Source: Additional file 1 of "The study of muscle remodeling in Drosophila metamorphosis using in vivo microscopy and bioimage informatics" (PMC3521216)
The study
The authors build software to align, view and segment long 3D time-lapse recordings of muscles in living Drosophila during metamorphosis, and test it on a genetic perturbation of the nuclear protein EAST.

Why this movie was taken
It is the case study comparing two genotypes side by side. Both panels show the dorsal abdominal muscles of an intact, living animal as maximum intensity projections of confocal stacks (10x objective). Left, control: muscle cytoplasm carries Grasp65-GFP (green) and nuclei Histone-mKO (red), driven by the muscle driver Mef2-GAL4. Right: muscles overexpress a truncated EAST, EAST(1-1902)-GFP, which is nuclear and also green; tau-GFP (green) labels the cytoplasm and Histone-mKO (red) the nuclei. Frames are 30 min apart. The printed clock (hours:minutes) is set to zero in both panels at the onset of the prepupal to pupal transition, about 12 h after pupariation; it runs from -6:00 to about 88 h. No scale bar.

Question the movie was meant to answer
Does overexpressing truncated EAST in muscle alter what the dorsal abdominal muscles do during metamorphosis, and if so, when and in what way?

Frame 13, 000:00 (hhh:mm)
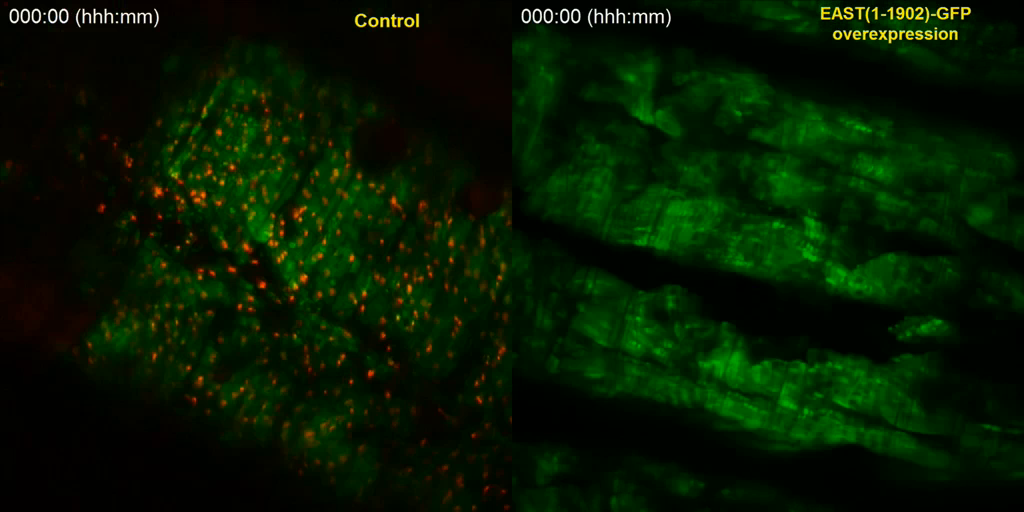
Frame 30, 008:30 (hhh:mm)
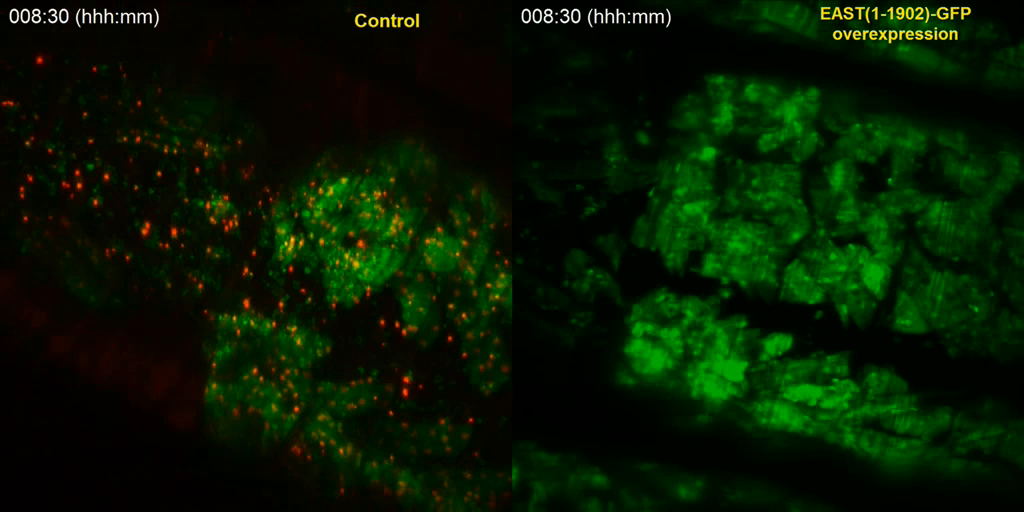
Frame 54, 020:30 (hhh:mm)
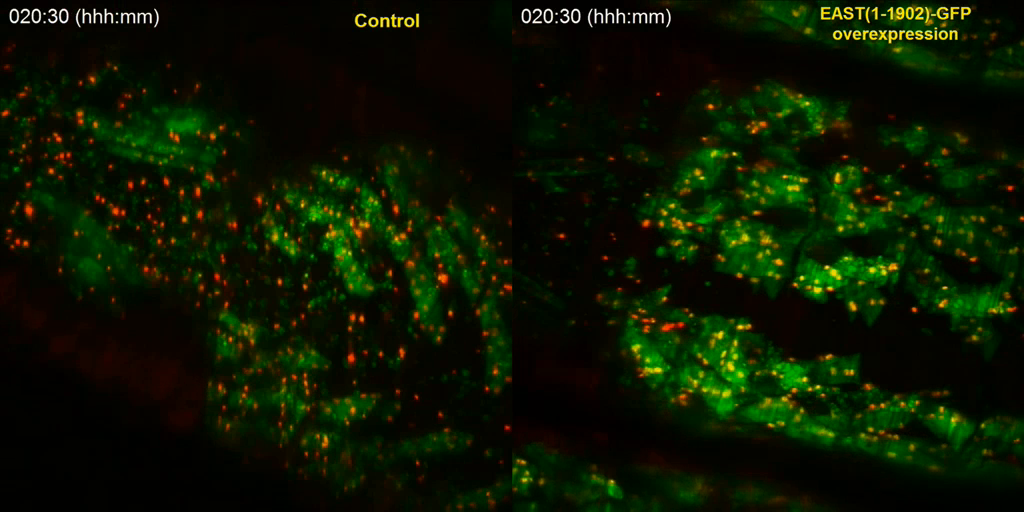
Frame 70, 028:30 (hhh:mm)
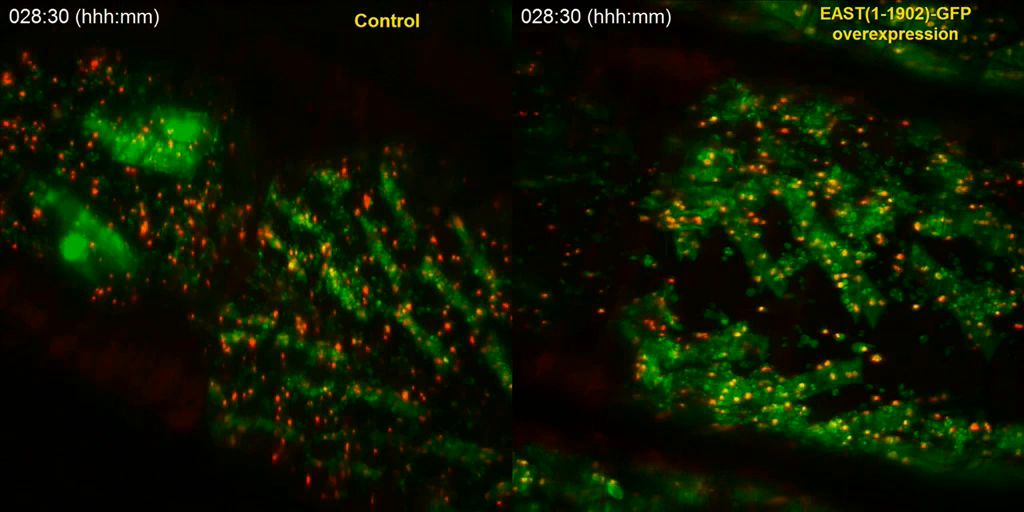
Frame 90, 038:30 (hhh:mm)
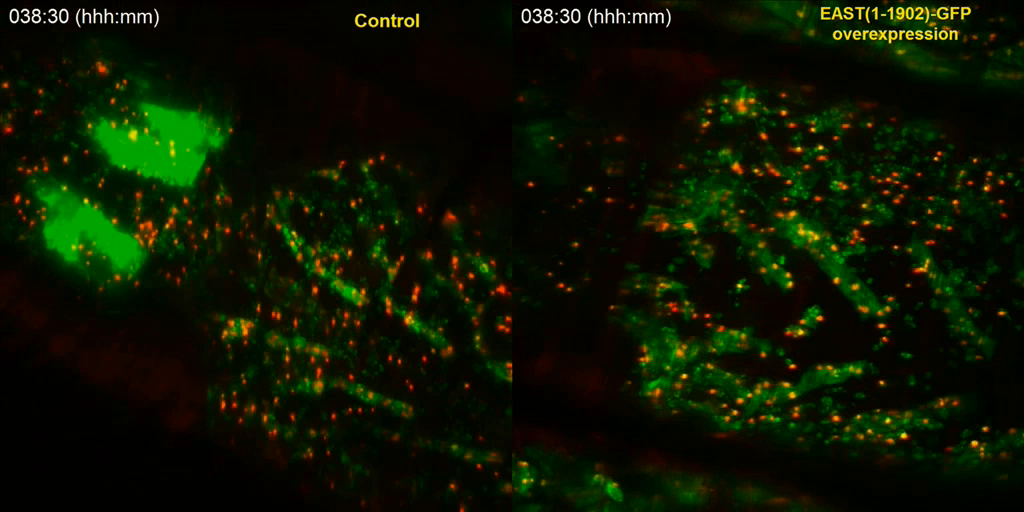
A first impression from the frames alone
A local cluster of nuclei is rich in Histone-mKO but poor in GFP while its neighbours carry both. When Histone-mKO returns by 12:30, a tight group of streaked nuclei at the front of one medial block shows little GFP, while most nuclei in the sheet show both signals. It persists to about 26:00 and has largely faded by 28:30. It lies near the block that looked bright and clumpy at 8:30. Inference: this fibre or part of it may have started dying early and lost nuclear EAST-GFP while keeping stable histone. If so, nuclei low in the construct may be those not protected, linking EAST dose to survival fibre by fibre. The nuclei could instead belong to debris or another cell type.

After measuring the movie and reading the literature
Red-only nuclei where a muscle strip vanished
In one fly pupa, at one place, a few neighbouring nuclei keep their red histone label but show little green protein just after a strip of muscle there disappeared, and the movie cannot tell why, since most other places that lost muscle do not show it.

The explanation that first looked best did not generalise. If losing muscle turned nuclei red-only, other holes opening in the same animal should show it. Of 35 other places that quickly lost green and could be scored, 3 passed a red-to-green ratio of 2 and none reached 2.4, against 2.3-2.7 here; the nuclear green peak relative to red did not change significantly. The cluster is therefore one unusual site in one animal, and its cause is open.

The cluster itself is real. When the red channel comes back, 6-7 nuclei at the front of one medial block stand out, 4-5 of them with a ratio above 2. It beats chance grouping in six of eleven tested frames up to frame 65 and is visible without comment in published Fig. 3d'.

Its colour overstates the difference. Red is off from frame 10 to 36 in this panel only, so its return is acquisition. Much of the green on yellow nuclei appears when red is added, as video colour subsampling would give. At frame 36, with red off and tissue aligned, 4 of 6 cluster nuclei have almost no green peak, against 4 of 44 others on a similar background; one of the six looks ordinary. At frame 35 the same test is not significant. Nuclear GFP is probably low in most of this group.

Just before, between about 10:00 and 11:30, green here halved and a curled strip gave way to a dark hole. About as much green was lost from the neighbourhood as from the site, so little moved alongside. The group does not simply fade by 28:30: it splits and disperses.

I lean, at about 40%, to early loss of one strip whose nuclei kept stable histone and lost EAST-GFP. This would extend PMC4855724, where dying abdominal muscles leave bright, lasting histone-mKO nuclei. EAST-GFP in dying gland cells moves to chromosomes (PMC1853232), which does not predict loss. Other nuclei uncovered by a withdrawing strip (30%) are nearly as likely. Fibre identity, death, depth and mechanism are untested and cannot be tested in this projection.

The proposed link from EAST dose to survival is not supported: no matching group is seen before eversion, and across 36 tiles higher red-to-green ratio went with later loss. That test is coarse. All six figures were opened; the movie is the only supplement. Raw stacks, mosaic EAST and death or hemocyte markers would decide.

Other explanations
(1) The strip withdrew or broke and uncovered other, deeper nuclei with low GFP (another cell type or layer): 30%. For: abrupt exposure, later splitting and movement, 0 of 35 other losses give this ratio. Against: cells with UAS-histone-mKO under Mef2-GAL4 should carry UAS-EAST-GFP too; little green recovered nearby, though withdrawal in depth or under other muscle would hide it.
(2) Display effect only (subsampling, merged bright nuclei, no cytoplasm above): 15%. For; two spots look merged; frame 35 not significant. Against: frame 36 red-off counts (4 of 6 vs 4 of 44), published figure.
(3) Fibre had low EAST from the start and so was unprotected: 10%. Against: no significant red-rich group at frames 1, 3, 7, 9 (p 0.24-0.54; frame 8 marginal, p=0.044, elsewhere); over 36 tiles higher R/G goes with LATER green loss (rho +0.43, p=0.009). That test is coarse, with dependent tiles and depth confounds, so it does not disprove it.
(4) Unidentified: 5%.

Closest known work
Nearest: PMC4855724 (opened, passages): live imaging of dying abdominal muscles with H2Av-mKO and MHC-tau-GFP; myonuclei condense and brighten without fragmenting and fluorescent proteins persist 3-4 days in fragments. Same: long-lived histone-mKO nuclei from dead muscle. Differs: no second nuclear protein. Left as new: only a possible drop of EAST-GFP relative to histone in 4-5 nuclei at one site.
PMC1853232 (opened, passages): EAST-GFP is mobile in nucleoplasm and moves onto chromosomes in permeabilised and pupal salivary gland cells. Differs: relocation, not loss; gland; not the 1-1902 form in muscle. It does not predict loss.
PMC12393715 (opened, passages): hemocytes engulf and carry muscle fragments. Differs: no nuclear reporter ratio in passages read.
PMC4785973 (opened, passages): remodelled muscles, same reporters; nothing on this point in passages read.
PMC3521216 (opened): pictures the cluster, does not discuss it.

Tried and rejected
Histolysis makes nuclei red-only as a rule: came out against (3 of 35 sites above 2, 0 of 35 above 2.4; peak/red p=0.23). Low EAST predicts early loss: sign opposite (rho +0.43, 36 tiles). Raw R/G as GFP dose: rejected, red adds apparent green. Nuclei over bare background: no green peak with red off (n=9), but they may have moved between frames, so not used as support. Timing of GFP loss against muscle loss: cannot be run, red off at frames 10-36. Prepupal red-off positive control: weak. Frame 35 repeat of the red-off test: not significant (p=0.06). Streaking as condensation: shapes overlap. Bright clump at 8:30 as the dying fibre: site green peaks at 96 at frame 28, returns to 74 by frame 31, then falls; link unproven. Literature on nuclear GFP loss with retained histone: nothing closer found in the searches made.

